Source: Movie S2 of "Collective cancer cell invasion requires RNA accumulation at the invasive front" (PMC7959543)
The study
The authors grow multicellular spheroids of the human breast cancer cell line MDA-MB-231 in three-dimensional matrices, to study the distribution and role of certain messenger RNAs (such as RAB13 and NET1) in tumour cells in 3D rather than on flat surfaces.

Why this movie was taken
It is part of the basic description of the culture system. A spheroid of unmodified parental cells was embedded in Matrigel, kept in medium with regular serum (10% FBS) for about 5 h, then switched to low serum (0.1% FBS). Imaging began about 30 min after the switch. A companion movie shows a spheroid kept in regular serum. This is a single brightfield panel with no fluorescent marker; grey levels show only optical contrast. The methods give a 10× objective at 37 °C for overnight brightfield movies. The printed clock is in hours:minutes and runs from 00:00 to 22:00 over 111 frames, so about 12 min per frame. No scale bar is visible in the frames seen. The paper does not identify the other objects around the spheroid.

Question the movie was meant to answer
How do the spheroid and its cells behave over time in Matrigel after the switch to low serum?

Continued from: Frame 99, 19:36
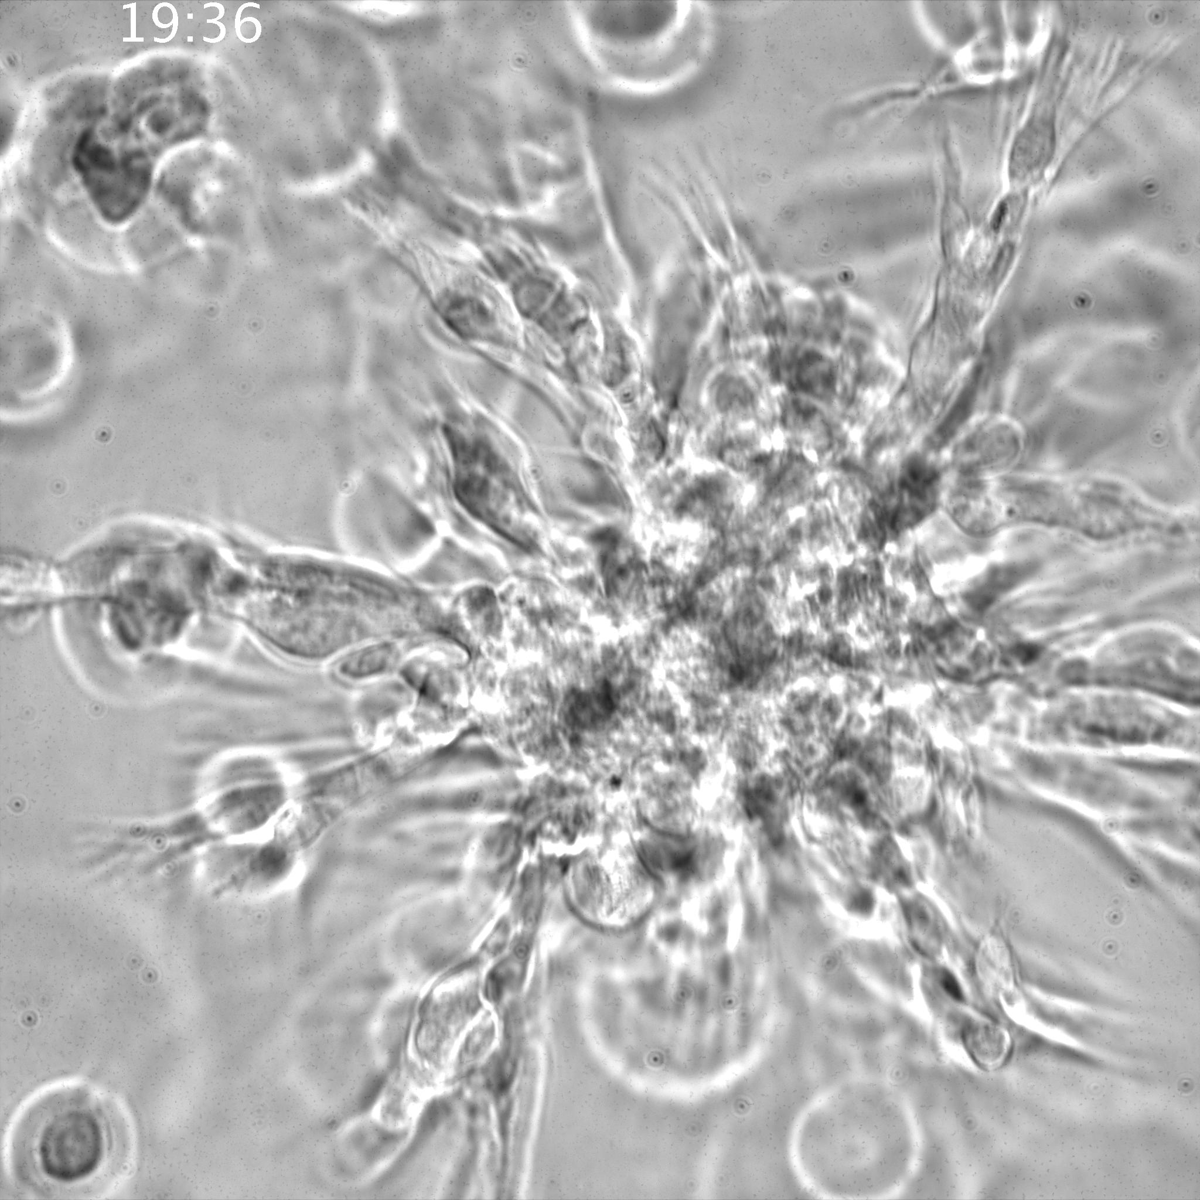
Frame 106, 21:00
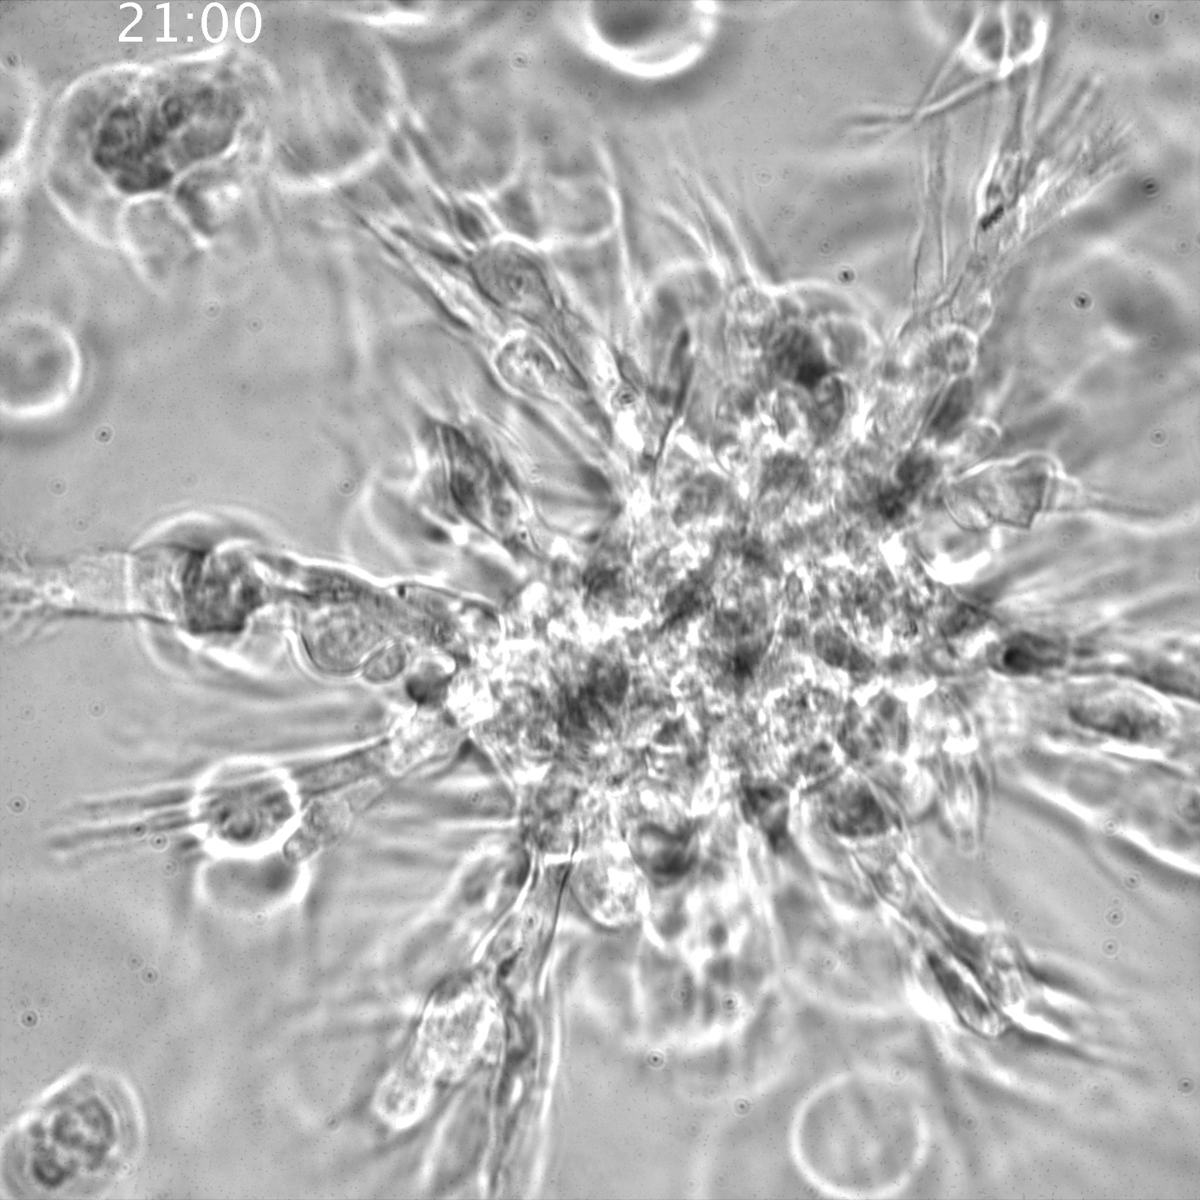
The spheroid's strands are now mixing cells from the core with neighbours taken up from the gel. In the broadest strand, the dark rounded neighbour that came in from outside travels on toward the mass and is hard to separate from the strand by 21:00, while a pale, frayed process still reaches far beyond it. Its inward travel is therefore not a strand cell sliding back; the strand or contracting gel may pull it, or it may migrate along the track.

In the leader beside the upper lobe, the brush does draw back, the outer swelling thins, and a rounded body appears near the base. Backflow of cytoplasm is likely, which reopens whether those swellings were two cells. Beside it, a long process collapses into a compact body with a thin tip by about 20:24, as integrin grip probably yields to actomyosin tension.

Between the bottom fan and opposite flank, the strand closes around the round neighbour at its end, and the two form a smooth spindle as a dark body gathers behind.

The separate rounded cell becomes almost spherical by 20:48, then abruptly elongated and granular by 21:00, with dark clumps. This suits division with blebbing daughters, but death by fragmentation is possible. No cell has clearly detached from the spheroid.

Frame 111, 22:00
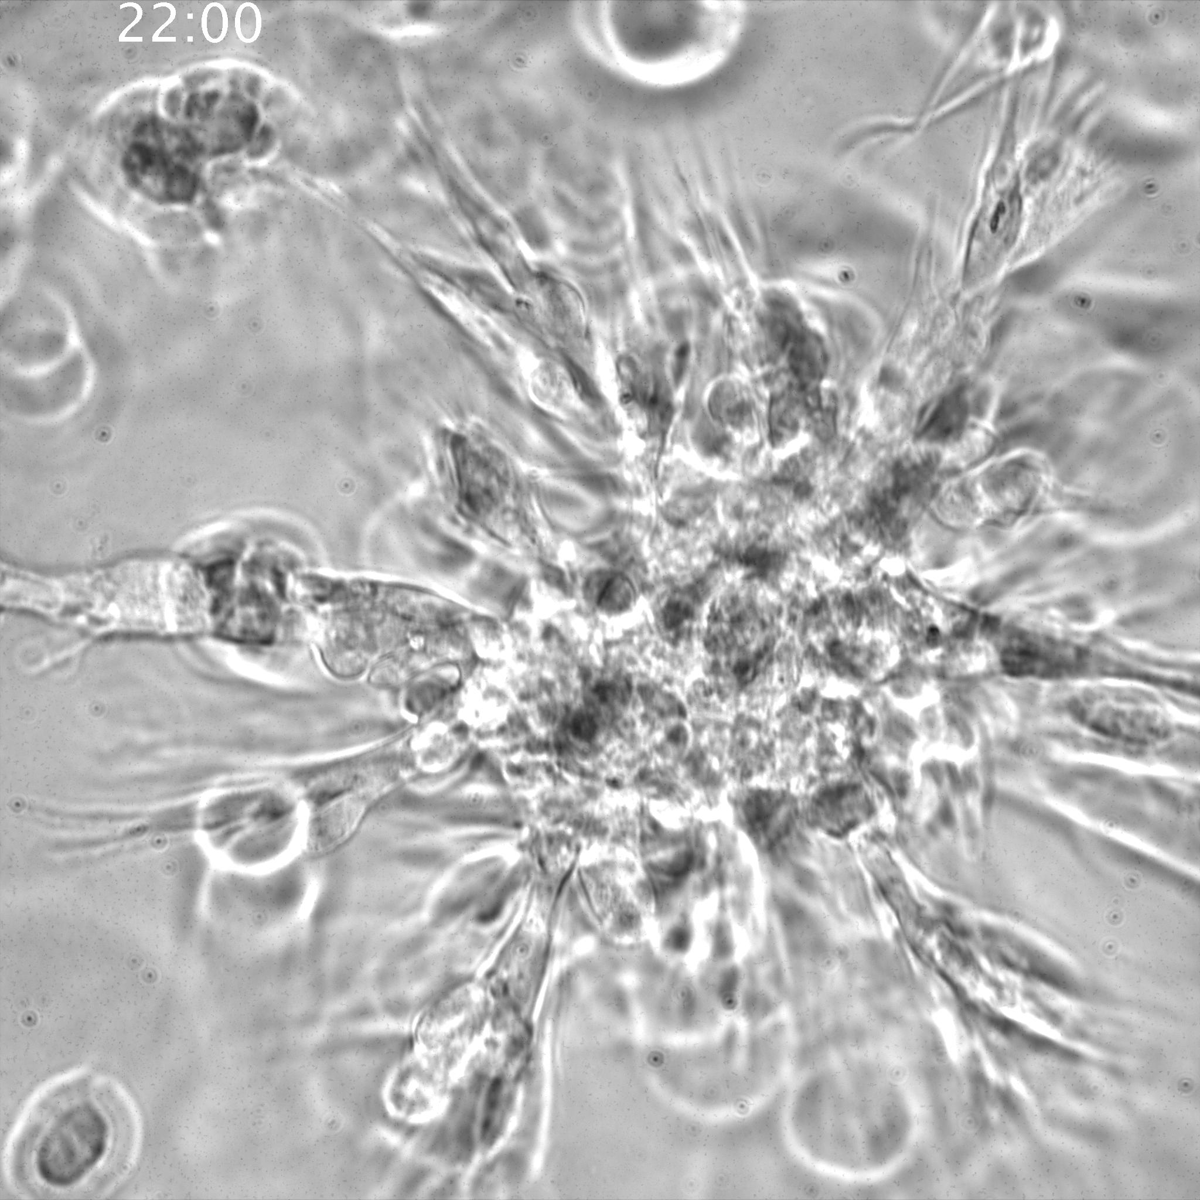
The spheroid ends the film still exchanging bodies between mass, strands and surrounding gel, with no common direction. In the broadest strand, the dark neighbour is drawn slightly closer to the mass, while a wide, forked process holds the track ahead. The leader beside the upper lobe instead refills: the rounded body near its base fades as a slender body becomes distinct farther out from about 21:36, so its backflow was temporary. Between the bottom fan and opposite flank, the smooth spindle frays into several spikes, reaching slightly farther while the dark body behind stays at the mass.

The separate granular cell settles by 21:24 into one smooth oval crossed by a faint pale band. This argues against progressive fragmentation and fits two daughters pressed together, so division is now the better reading, though no clear separation is seen.

Over 22 hours in low serum, this spheroid changed from a compact cluster into a core with radiating, cell-filled strands, some built with cells from outside it. The companion spheroid in regular serum stays compact for about 20 hours, which agrees with reports that serum withdrawal induces invasion here (PMC10411857). Matrigel's laminin probably supplies the grip. No cell clearly detached.

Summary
Actin protrusion, integrin grip and actomyosin pulling are the likely machinery of invasion here, though none is labelled. At 00:00 the spheroid was compact with rounded edge cells. Short spikes appeared on one flank by 01:36, tapered processes reached well into the gel by 03:36, and by 06:36 several sides were protruding, one leader testing two fronts. Cell bodies followed later: swellings travelled along processes from about 08:12 to 09:24, and by 13:12 elongated, spindle-shaped leaders headed strands around the mass. Neighbours also joined. A separate cell became continuous with the side lobe by about 10:48, its arm carried in a small round body by 12:12, and neighbours on several sides were later drawn to the mass or its strands. From 14:24 to 17:24 broad strands filled, probably with cells using opened tracks. Fronts forked, collapsed and regrew throughout. At 22:00 cell-filled strands radiated from a smaller, irregular core, and no cell had clearly detached.

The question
After the switch to low serum, this spheroid's cells invade Matrigel: protrusions come first, bodies follow within hours, and the compact cluster becomes a core with multicellular-looking strands. The contrast between 00:00 and 13:12 shows the transition, 06:36 shows protrusion ahead of bodies, and 17:24 and 22:00 show thick strands persisting despite reversals. The companion spheroid in regular serum rearranges but forms no strands over about 20 hours, so low serum goes with invasion rather than merely allowing it; this is one spheroid each, but other work from this system reports that serum withdrawal induces collective, E-cadherin-dependent invasion (PMC10411857). Integrin grip is supported by two further companions: established strands withdraw under an integrin-blocking antibody and persist under a control antibody. Whether cells move as true groups is answered only partly, because boundaries inside strands are unclear, neighbours contribute cells, and one focal plane hides detachments in depth. The movie says nothing about RAB13 or NET1 mRNA.

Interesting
First, strands gain cells from outside. One neighbour was followed from a lone round cell to a strand tip (16:24 to 18:24), another came in from beyond the field to the broadest strand (19:36 to 22:00), and a third moved to the opposite flank after a process reached it (13:12 to 14:24). I am fairly sure of the inward movements, unsure whether strands pull these cells, the gel contracts, or they migrate; at least one rounded cell, above the mass, did not approach. Beads in the gel, two-colour mixed cells in 3D, and myosin or ROCK inhibition would separate these.

Second, leaders may open tracks for followers, since strands fill behind established fronts (14:24, 17:24). I am moderately sure; one elongated cell, or a captured neighbour, could mimic a file. Mosaic labelling, fluorescent laminin and protease inhibitors would distinguish digestion from pushing.

Third, a leader can hold competing fronts and keep one, as on the side lobe between 05:24 and 08:12, where the newer front wins. I am fairly sure of the switch, unsure of its cause. Adhesion and RAB13 mRNA reporters imaged together could test whether the winning front gathers adhesion or mRNA first.

